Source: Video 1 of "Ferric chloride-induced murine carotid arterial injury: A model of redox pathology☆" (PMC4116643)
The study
The authors refine a mouse model used to study thrombosis, in which filter paper soaked in ferric chloride (FeCl3) is placed on the outside of the exposed carotid artery to cause oxidative injury. They vary FeCl3 concentration and exposure time, and compare wild-type and cd36 null mice.

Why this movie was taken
It is the representative recording for 7.5% FeCl3 applied for 1 min to the left common carotid artery of an anaesthetised C57Bl6 mouse; the caption does not give the genotype. Rhodamine 6G, injected into the jugular vein beforehand, labels blood components including platelets (bright in greyscale). Black plastic under the artery blocks background fluorescence. Single-panel intravital fluorescence microscopy with water immersion objectives; blood flow is from right (heart) to left (head). The usual protocol records 10 s every minute for 10 min, then 10 s every other minute, and the field may be moved along the vessel. No clock or scale bar is visible in the supplied frames; playback timing is not stated.

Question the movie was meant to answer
What happens to the labelled blood components and to blood flow in the artery over time with this treatment?

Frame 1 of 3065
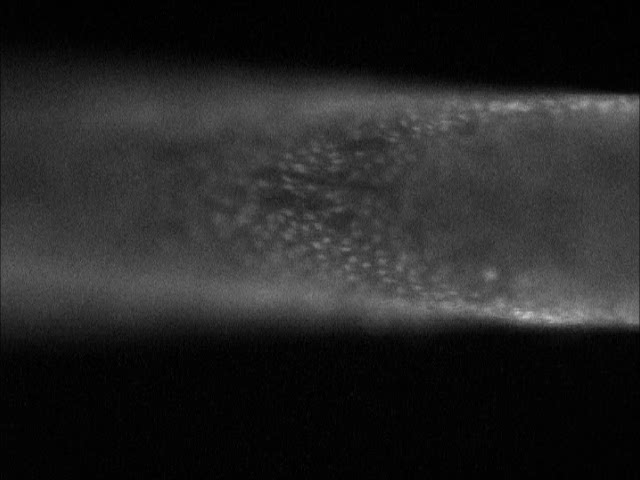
The system is a mouse common carotid artery, a muscular-elastic tube carrying fast, pulsatile blood from the heart toward the head. Its endothelium normally keeps platelets quiescent, by releasing nitric oxide and prostacyclin and by covering the collagen beneath. Ferric chloride on the outer surface is known from other work to drive oxidative injury inward through the wall. Endothelial damage, adsorbed plasma proteins and red-cell material then recruit platelets, while thrombin and fibrin stabilise the growing plug. The experiment asks whether a mild, one-minute dose makes that plug grow, break up or close the lumen.

At this moment the artery appears open: the lumen holds only diffuse, even rhodamine 6G signal, with no bright mass projecting into it. Single platelets are not resolved, as expected if they pass too quickly to be caught. The small, evenly spaced ovals forming an arc that joins the bright wall edges are probably cells in or on the wall, either dye-loaded endothelium or adherent blood cells; the arc likely marks where the focal plane cuts the curved vessel, rather than an injury border. One larger bright spot near a wall may be an adherent leukocyte or small platelet cluster. This frame alone cannot establish flow, nor whether ferric chloride has already acted.

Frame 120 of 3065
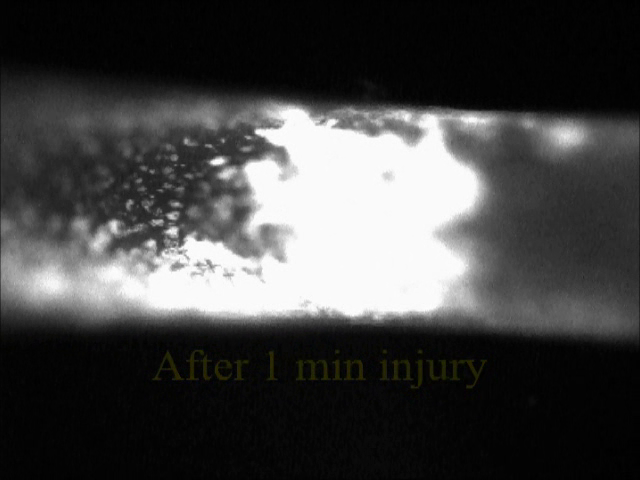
Ferric chloride has turned a quiet wall into a strongly thrombogenic one: dense rhodamine 6G-labelled material, most likely a platelet-rich thrombus with some leukocytes, now spans the artery's visible width. The caption marks the earlier view as pre-injury, so that frame was an uninjured baseline. The movie cuts from there to an already large mass, so its initiation and growth are not shown. Its later shift reflects the field moving, which brings its lobed heart-side edge and the far less labelled upstream segment into view.

Headward, one wall carries a thick deposit, and brighter, irregular clumps lie among the small ovals, probably platelets adhering to damaged endothelium. Oxidised wall components and locally generated thrombin probably drive this recruitment. Saturated signal hides the thrombus's depth, so spanning the width does not prove occlusion, and flow remains unresolved. Before injury, the arc of ovals moved while the bright spot stayed put, supporting a shifting focal plane.

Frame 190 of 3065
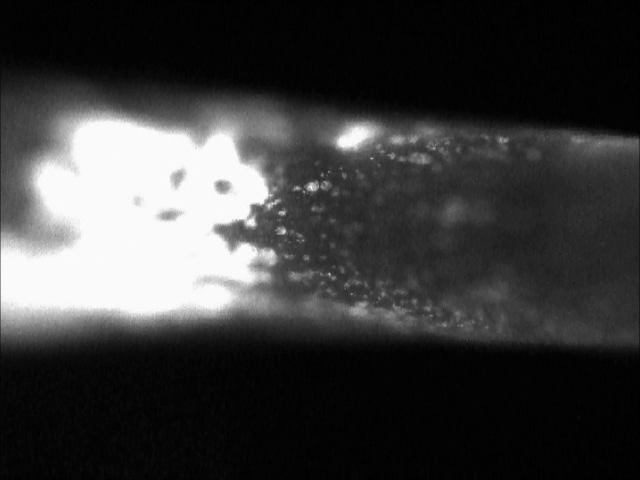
The thrombus holds firm over this interval: it neither visibly grows nor sheds. Its heart-side notch, the bright clump on the nearby wall and several internal gaps keep the same spacing as the field slides toward the heart. Platelet integrins bridged by fibrinogen, perhaps reinforced by fibrin, probably anchor it, though this dye cannot distinguish the adhesive proteins.

Those gaps suggest the mass is packed aggregates rather than a uniform plug. They may be pores, trapped red cells (which take up little dye) or less labelled material, so they do not prove that blood passes through. They vanish and reappear with focus, so they do not show consolidation and loosening.

The heart-side segment, which I called far less labelled, carries many small puncta once in focus, some abutting the thrombus. These are probably single platelets or small aggregates on injured endothelium, although labelled wall cells remain possible. Flow is still unresolved, so occlusion remains unproven.

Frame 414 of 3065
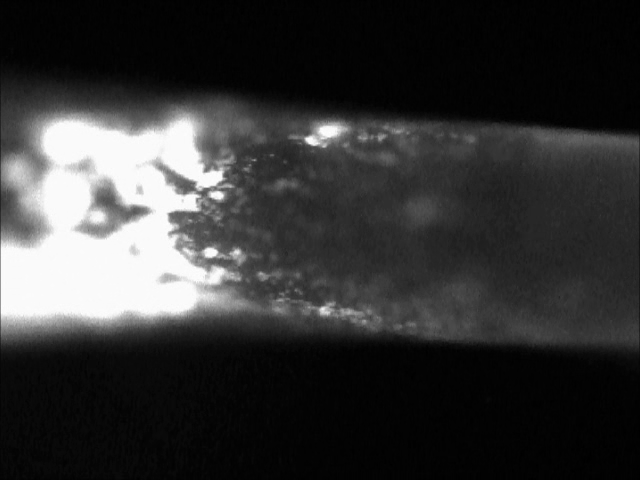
The lumen-spanning thrombus is loosening and probably shedding platelets, while its wall-bound part holds. As the field slides toward the heart, the bright wall clump and a neighbouring small cluster keep their spacing, so they appear attached rather than rolling. Farther toward the heart, the artery carries only small puncta and a thin labelled wall lining, so the dense thrombus stays local.

The field then slides back headward, with no obvious break, and the thrombus has changed. Compared at similar focus on the wall puncta, its mid-lumen part is about a fifth shorter than before, the share of dark gaps inside it has roughly doubled, and its heart-side edge has drawn back a little and become a fringe of fragments and puncta along the vessel axis. Shear is probably eroding loosely bridged platelets, although aggregates rearranging and a residual focus difference may contribute. No piece is seen to break away, because the thrombus was partly out of view, and the gaps do not show that blood passes through. Much of the mass beside one wall remains.

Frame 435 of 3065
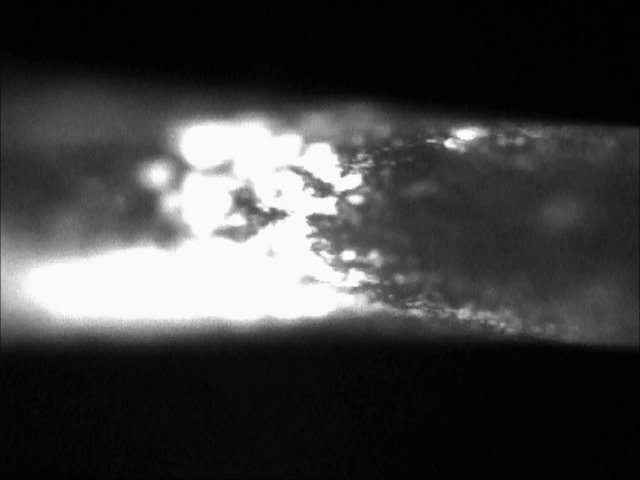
The thrombus remains anchored, and its headward extent is now clearer: a cluster of rounded aggregates ends partway along the vessel, while a longer deposit tapers headward along one wall. The field slides toward the head, but the aggregates, the wall clump and the small rounded cluster just downstream keep nearly the same spacing, so this cluster appears attached rather than a departing embolus. Flow carries activated platelets and released ADP and thromboxane downstream, which could help extend such a wall-bound tail, though its growth is not seen here.

One local change stands out: the heart-side lobe near the opposite wall loses its bright upper peak, leaving a smaller lobe and dim haze. Platelets may have been shed or compacted there, but the internal gaps sharpen at about the same time, so a focal shift is also plausible, and no fragment is seen leaving. The dim lumen beside the tail could let blood pass, yet no flow is resolved.

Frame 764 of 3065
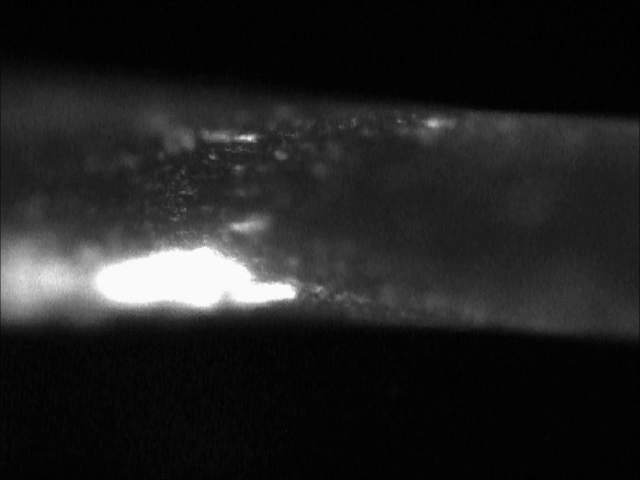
The lumen-spanning part of the thrombus wears down and is then lost, leaving a platelet-rich deposit along one wall. Within the first recording, where the caption calls this the most injured area, the heart-side lobe beside the opposite wall dwindles and the bridge across the lumen narrows, so its labelled mid-lumen area falls by about a quarter, although focus also shifts. The rounded aggregates and a slimmer bridge persist up to the cut. At the captioned 2 min they are absent, and only about a third of the labelled area remains. The caption says the initial thrombi washed away, which implies flow strong enough to carry them off, though neither the final detachment nor the flow is seen. So the firm anchoring I described applies to the wall-bound part.

Aggregates projecting into the lumen take the most shear, and the sparsely packed outer regions known from other thrombi probably let platelets detach while wall-bound ones stayed. Small clumps on the opposite wall may be remnants, and puncta still cover the injured surface, so it could recruit again. Another blurred deposit lies headward on the same wall as the main one; it is probably what remains of the headward taper, although a lodged fragment is possible.

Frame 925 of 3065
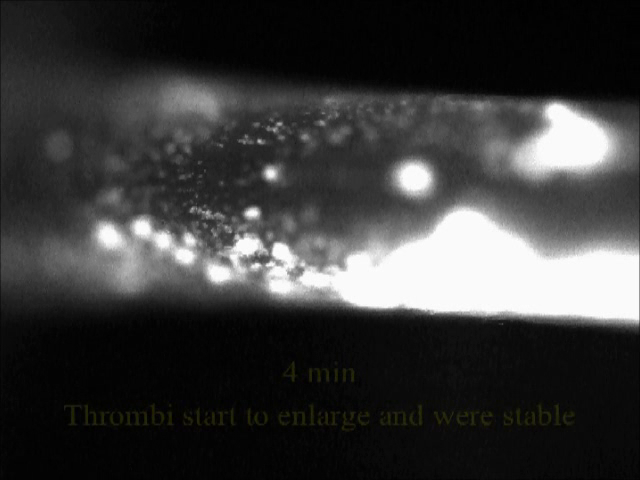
The injured wall loses still more thrombus before it rebuilds. By 3 min the wall-bound deposit is shorter and thinner, with roughly half or less of its 2 min labelled area, so wash-off probably continued off camera. At the same time, compact bright aggregates now stud both walls, the first sign of new recruitment. During the 3 min recording the deposit, a pair of rounded aggregates just headward and the small opposite-wall clusters keep their spacing as the field slides, so they appear attached. After the cut to 4 min, a mass about six times larger in labelled area lines the same side, its peak reaching about halfway across the visible lumen, and a sizeable aggregate sits near the opposite wall.

The caption reports enlargement, but growth happened off camera, and a shifted field and brighter signal may exaggerate it. Thrombin, ADP and thromboxane probably activate arriving platelets, while fibrin may make this build-up more cohesive than the first. The captioned stability cannot be judged from this first view. A dim channel persists between the masses, so the artery is narrowed, not demonstrably closed; flow remains unresolved.

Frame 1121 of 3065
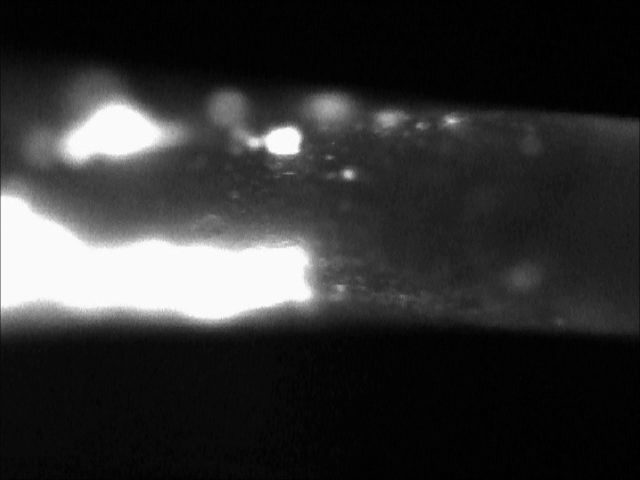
The enlarged thrombus now holds together as an anchored, one-sided mass, which supports the captioned stability over this short recording. As the field slides toward the heart, its peak, its blunt heart-side end and the aggregates near the opposite wall keep nearly constant spacing, so none appears to be rolling or detaching, and no further growth is evident. The first thrombus opened up and lost area within its recording, so this one is resisting arterial shear better; platelet-platelet integrin bonds and fibrin, neither labelled here, are the probable reason.

The thrombus's full length is now clear: it ends abruptly on the heart side, beyond which the wall carries only sparse puncta, whereas more clusters lie along the headward wall. The blunt end may mark the edge of the most damaged wall, while activated platelets and soluble agonists carried downstream could favour headward recruitment; focus also alters how many puncta appear. A dim channel runs alongside the thrombus, so it is probably non-occlusive here, though flow itself remains unresolved.

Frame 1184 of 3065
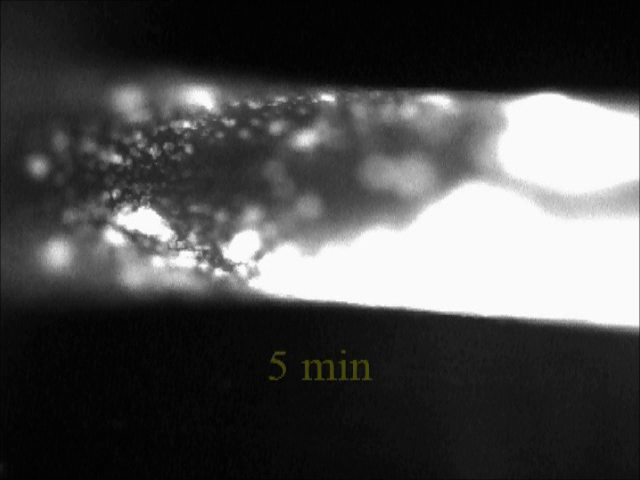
The thrombus is probably growing from both sides of the artery, leaving much less visible room for blood between captioned 4 and 5 min. During the rest of the 4 min recording the mass stays anchored and does not change; its edges and neighbouring aggregates only round and blur as focus shifts. After the cut, a thicker deposit on the main wall faces a much larger mass on the opposite wall. That mass sits just heartward of the thrombus peak, as the earlier aggregate did, so it is probably the same one enlarged, although brighter, saturated signal may exaggerate this.

Platelets activated by ADP, thromboxane and thrombin probably add to both deposits, and rising shear in the narrowing could favour capture through von Willebrand factor. Headward, the main thrombus tapers into clusters and many puncta along the wall, consistent with downstream recruitment, although the puncta may include labelled wall cells. A thin, hazy gap remains, but neither flow nor occlusion is resolved.

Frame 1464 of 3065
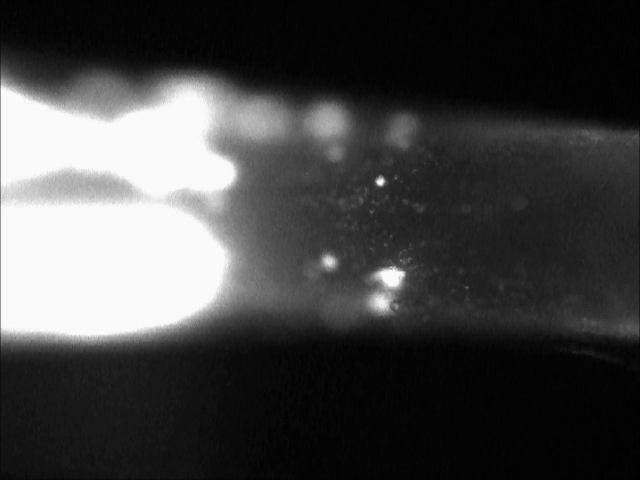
Two attached thrombi now face each other across the injured segment, and both hold firm through this recording. As the field slides toward the heart, their edges and the small clusters just upstream keep nearly constant spacing, so nothing is seen rolling, detaching or growing. The opposite-wall thrombus is a chain of joined aggregates that merge or separate with focus, suggesting it grew by nearby clusters fusing.

Both thrombi end at nearly the same place on the heart side. Beyond them, clusters and puncta thin out to an almost bare wall. This strengthens the idea that the limit of the most injured wall, probably set by the filter paper's edge, determines where platelets accumulate: agonists released from the thrombi are normally swept headward, leaving intact upstream endothelium quiescent.

A hazy gap runs between the masses, wider in the middle and narrow near the heart-side end. Blood could still pass, but hidden thrombus at other depths, glow from the saturated signal and unresolved flow leave patency unproven.

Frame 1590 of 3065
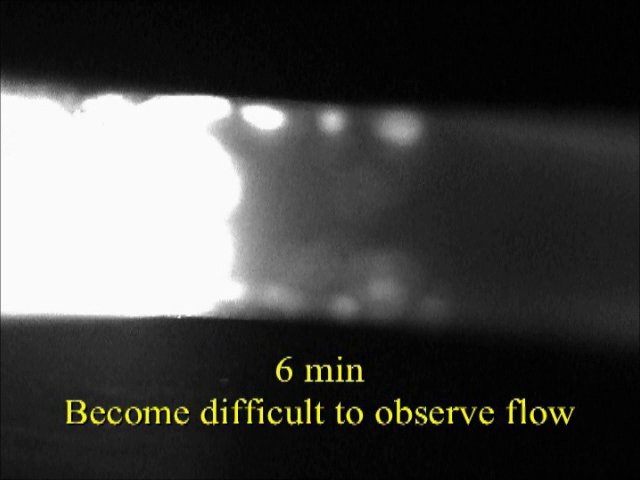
The two facing thrombi have probably joined across the lumen between the 5 and 6 min recordings, so labelled thrombus now spans the artery's visible width near its heart-side end. The former gap is gone, but the joining occurred off camera, and saturated signal could conceal a remaining channel. The caption says flow has become difficult to observe, consistent with severe obstruction but not proof that flow has stopped.

Growth was mainly inward: the heart-side face sits nearly where it did relative to the same row of small clusters on the opposite wall. Headward, the plug opens into a wedge along that wall, where many clusters and puncta adhere, while the main-wall thrombus tapers onward. As the passage narrowed, high shear probably promoted platelet capture through von Willebrand factor; if flow is now slowing, thrombin and ADP would linger and fibrin could consolidate the plug. During this recording the plug and upstream clusters stay anchored as the field slides toward the heart; puncta appear and disappear with focus.

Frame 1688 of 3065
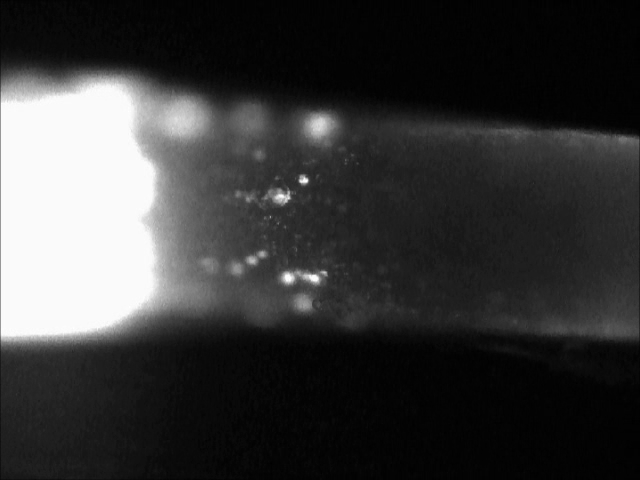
The plug is holding firm, with no visible growth or shedding at its heart-side face. Its small central notch persists, and the face keeps nearly the same distance from the clusters upstream as the field slides toward the heart. Platelet integrin bonds and thrombin-generated fibrin, neither labelled here, probably keep it cohesive. The lack of visible new build-up could mean that slowed blood delivers few fresh platelets, but the recording is short and flow remains unresolved.

The clusters that seem to float in the lumen are probably attached to the curved wall above or below it. They sharpen and blur in place, while a band of fine puncta shifts heartward and then back, as expected when the focal plane sweeps along a curved surface. Some aggregates form short chains along the vessel axis, perhaps laid down under earlier flow. Faint puncta also extend farther upstream, so that wall is less bare than I suggested, though some may be labelled wall cells.

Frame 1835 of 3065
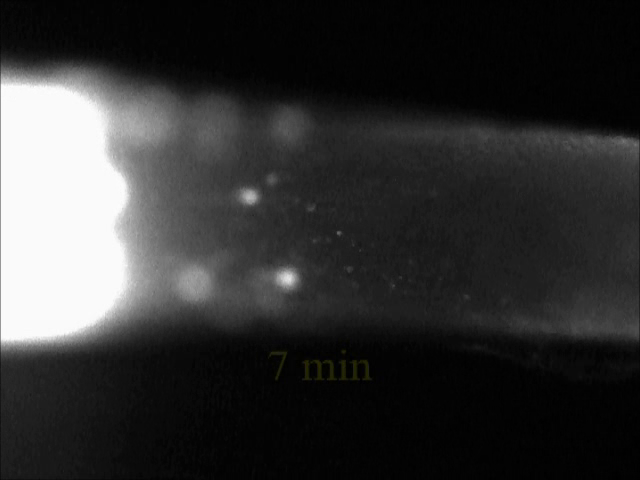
The plug persists from the 6 min to the 7 min recording without visibly extending heartward, but the smaller aggregates beside it have been remodelled. The plug's scalloped face keeps about the same distance from the row of opposite-wall clusters and from a bright pair in the lumen view. Near the main wall, however, a diagonal chain of small aggregates has faded or gone, a two-part cluster has become one compact bright aggregate with a dim neighbour, and a large rounded aggregate lies closer to the plug. The bright pair's focus is similar before and after the cut, so focus alone probably does not explain this. Platelets may have detached, been recaptured or pulled together by contraction, though all of this happened off camera.

During the rest of the 6 min recording, which the caption says is focused on the proximal, heart-side end, most upstream puncta return at the same positions as focus changes, so they are attached. One fleeting spot and a short streak could be cells still drifting past, but flow, and therefore complete occlusion, remains unresolved.

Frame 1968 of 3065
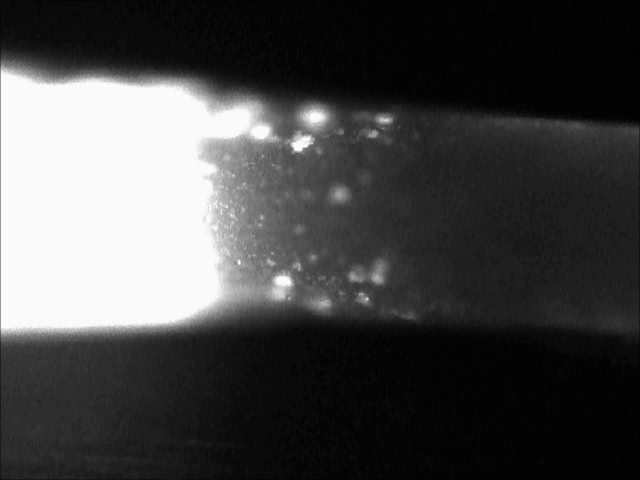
The plug has stopped advancing toward the heart: its face and the neighbouring aggregates hold still through the 7 min recording. They then reappear after an abrupt shift of view, probably the next recording, with nearly unchanged spacing. The bright lumen pair, the rounded aggregate near the main wall and the wall clusters are all displaced together with the plug face, so they remain attached. Fewer platelets may be reaching the plug because flow is slow, but flow is still unresolved.

The sharper focus now shows many fine puncta beside the plug, probably platelets or tiny aggregates on the injured wall. They thin out heartward, fitting a local injury, and need not be newly deposited. A two-part cluster also reappears where I described a compact aggregate, so focus explains at least part of the remodelling I reported at 7 min.

Headward, saturated signal spans the artery's visible width for a considerable length, consistent with an extended obstruction, although it could hide channels.

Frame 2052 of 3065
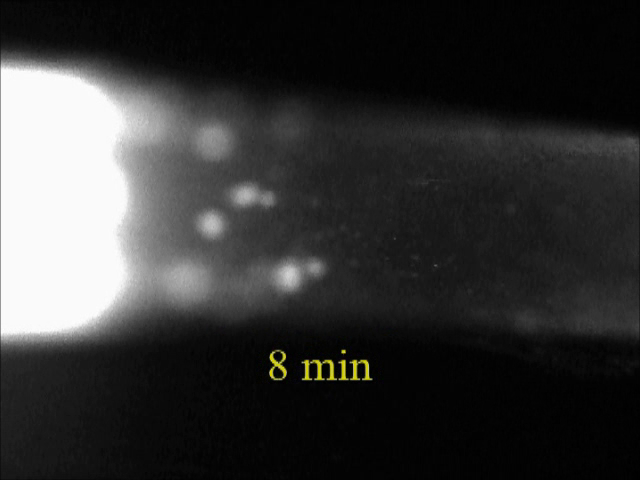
At the captioned 8 min the plug remains in place, with no clear growth toward the heart, but the aggregates just upstream of it have probably enlarged. For most of the interval its face, the projection along one wall and the neighbouring aggregates only rock slightly together, so all appear attached to the injured wall.

The view then jumps, with the field farther heartward and at another focus, perhaps across an unmarked break. The wall projection fades to haze, which focus can explain. The aggregates nearer the lumen centre are harder to explain that way: the lumen pair and the main-wall cluster carry about twice their former signal, a faint dot below the pair has become a bright, rounded aggregate, and two aggregates have a small partner on their heart side. Defocus should spread signal rather than add it, so platelets were probably captured there or drawn together by contraction, although depth and saturation limit the comparison and the change itself was not caught.

A few short streaks along the vessel axis farther upstream may be slowly drifting cells or attached platelets blurred by vessel motion, so residual flow is possible but unproven.

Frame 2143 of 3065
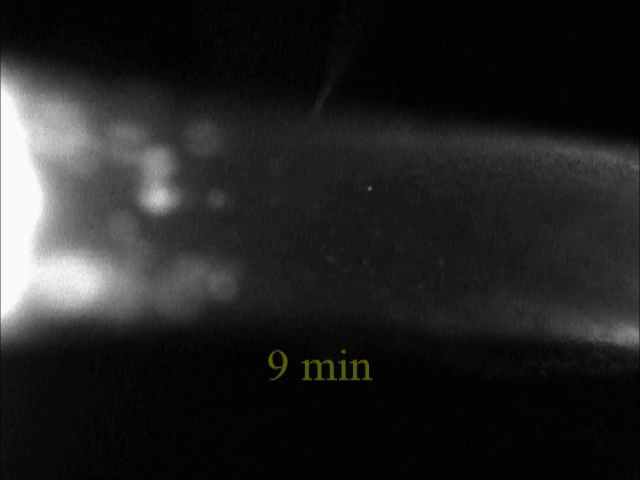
The plug is still in place and has not visibly advanced toward the heart between 8 and 9 min, while the platelet aggregates just upstream may have been partly remodelled. Through the rest of the 8 min recording, the plug face and its neighbours keep their spacing and only sharpen with focus, so they stay attached.

At the captioned 9 min the field lies further heartward. Several aggregates reappear at matching distances from the plug face, which suggests the same local wall sites still hold platelets. Two that were bright are now faint, however, and a rounded aggregate now joins the brightest one on its opposite-wall side. Losing and recapturing platelets could explain this, but a deeper or shallower focal plane probably explains much of it. The brighter clump beside the plug could likewise be growth or focus.

The plug face is now more pointed, but weaker saturation near the walls would do this without any loss. Brief upstream streaks and specks leave slow residual flow possible, so occlusion remains unproven.

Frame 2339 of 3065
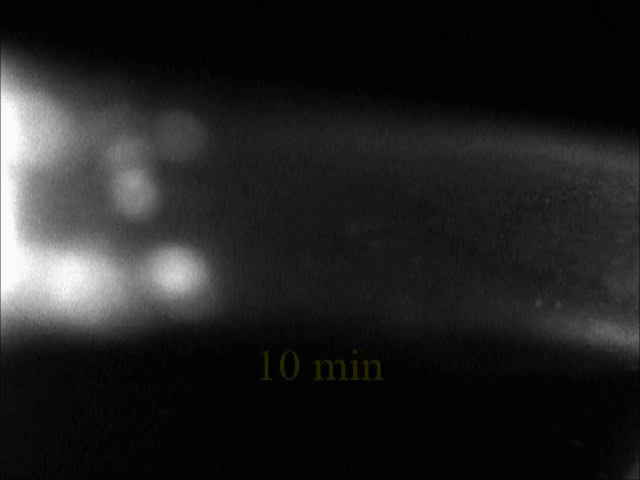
The plug has extended headward, although its heart-side face has not advanced. In the rest of the 9 min recording the field slides headward along labelled thrombus that fills the artery's visible width for about 1.9 vessel widths, against about 1.4 at 6 min, before opening into the wedge. There, bright separate aggregates crowd the opposite wall while the main-wall thrombus continues headward, ending roughly three vessel widths from the face. Activated platelets, thrombin and ADP carried or trapped downstream probably favour growth on that side, although brighter, saturated signal could hide channels and lengthen the apparent blockage.

After the cut to 10 min, the face keeps the same distance from the bright lumen pair. One local change may be real. Beside the main wall, just upstream of the face, a dim group of small aggregates is replaced by one large, bright, rounded aggregate, while the lumen pair dims. Platelets may have been captured there or drawn together by actomyosin contraction, but a different focal plane could merge and brighten existing clusters, and any change happened off camera. Flow remains unresolved.

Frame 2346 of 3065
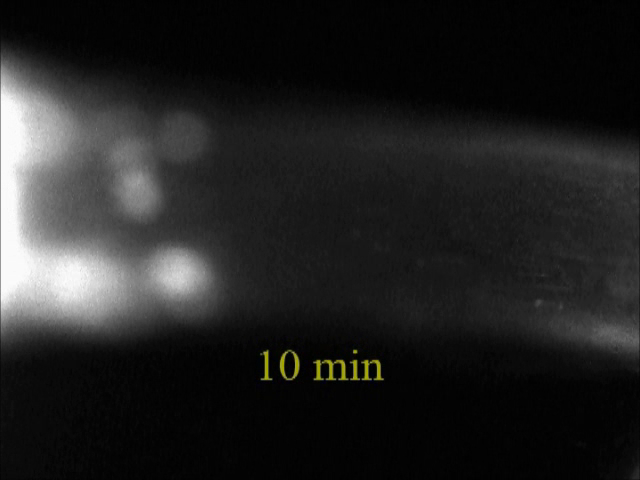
The plug and its neighbouring aggregates did not visibly grow, shed or rearrange over this very brief stretch of the 10 min recording. The large rounded aggregate beside the main wall, the dimmer lumen pair and the plug face keep their shapes and differ only by a slight rocking, probably from residual vessel motion. The large aggregate is therefore attached for now, rather than a fragment caught in passing, though this does not show how it formed.

Farther toward the heart, a few faint, short streaks along the vessel axis appear where none were distinct before, while two small puncta close by stay in place, probably platelets held on the wall. Because those puncta are not drawn out to the same degree, the streaks slightly favour cells drifting in the blood upstream of the plug. Focus or motion at another depth could also produce them, and neither their direction nor any passage through the plug can be read, so complete occlusion remains unproven.

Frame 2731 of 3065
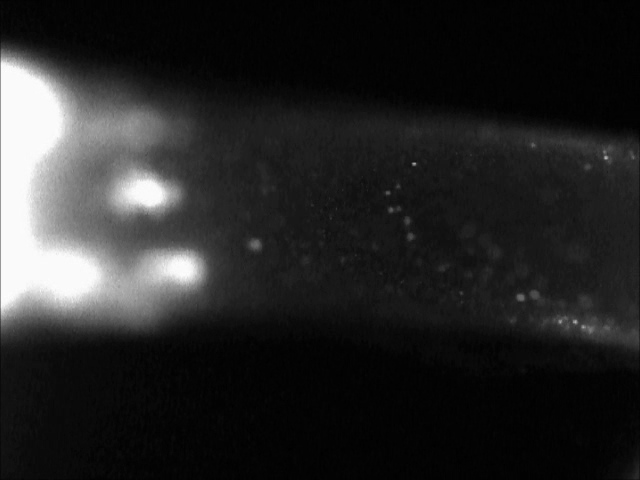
Blood upstream of the plug is still moving headward, but slowly enough for individual large cells to be picked out. The 11 min caption identifies them as leukocytes, whose mitochondria take up rhodamine 6G. During that recording, about three quarters of the cells that can be followed creep headward and very few go the other way, while short streaks mark faster ones and the plug's aggregates keep the same focus. This one-way bias points to residual flow rather than stagnant blood merely rocked by the pulse.

After an abrupt change of view, probably a new recording, many more rounded cells and fine puncta appear in sharper focus and streaks become scarce, so flow has probably slowed further. Most followed cells still edge headward. A solitary cell just upstream of the plug and a loose row farther heartward hold nearly still. They may be stalled in near-stagnant blood or tethered to the injured wall, perhaps by PSGL-1 binding P-selectin on activated platelets [PMC3033146].

The plug persists. From 10 to 11 min its face seems slightly closer to the lumen pair, which now looks merged, but brighter signal and refocusing could explain this. Passage beyond the plug, and so complete occlusion, remains unproven.

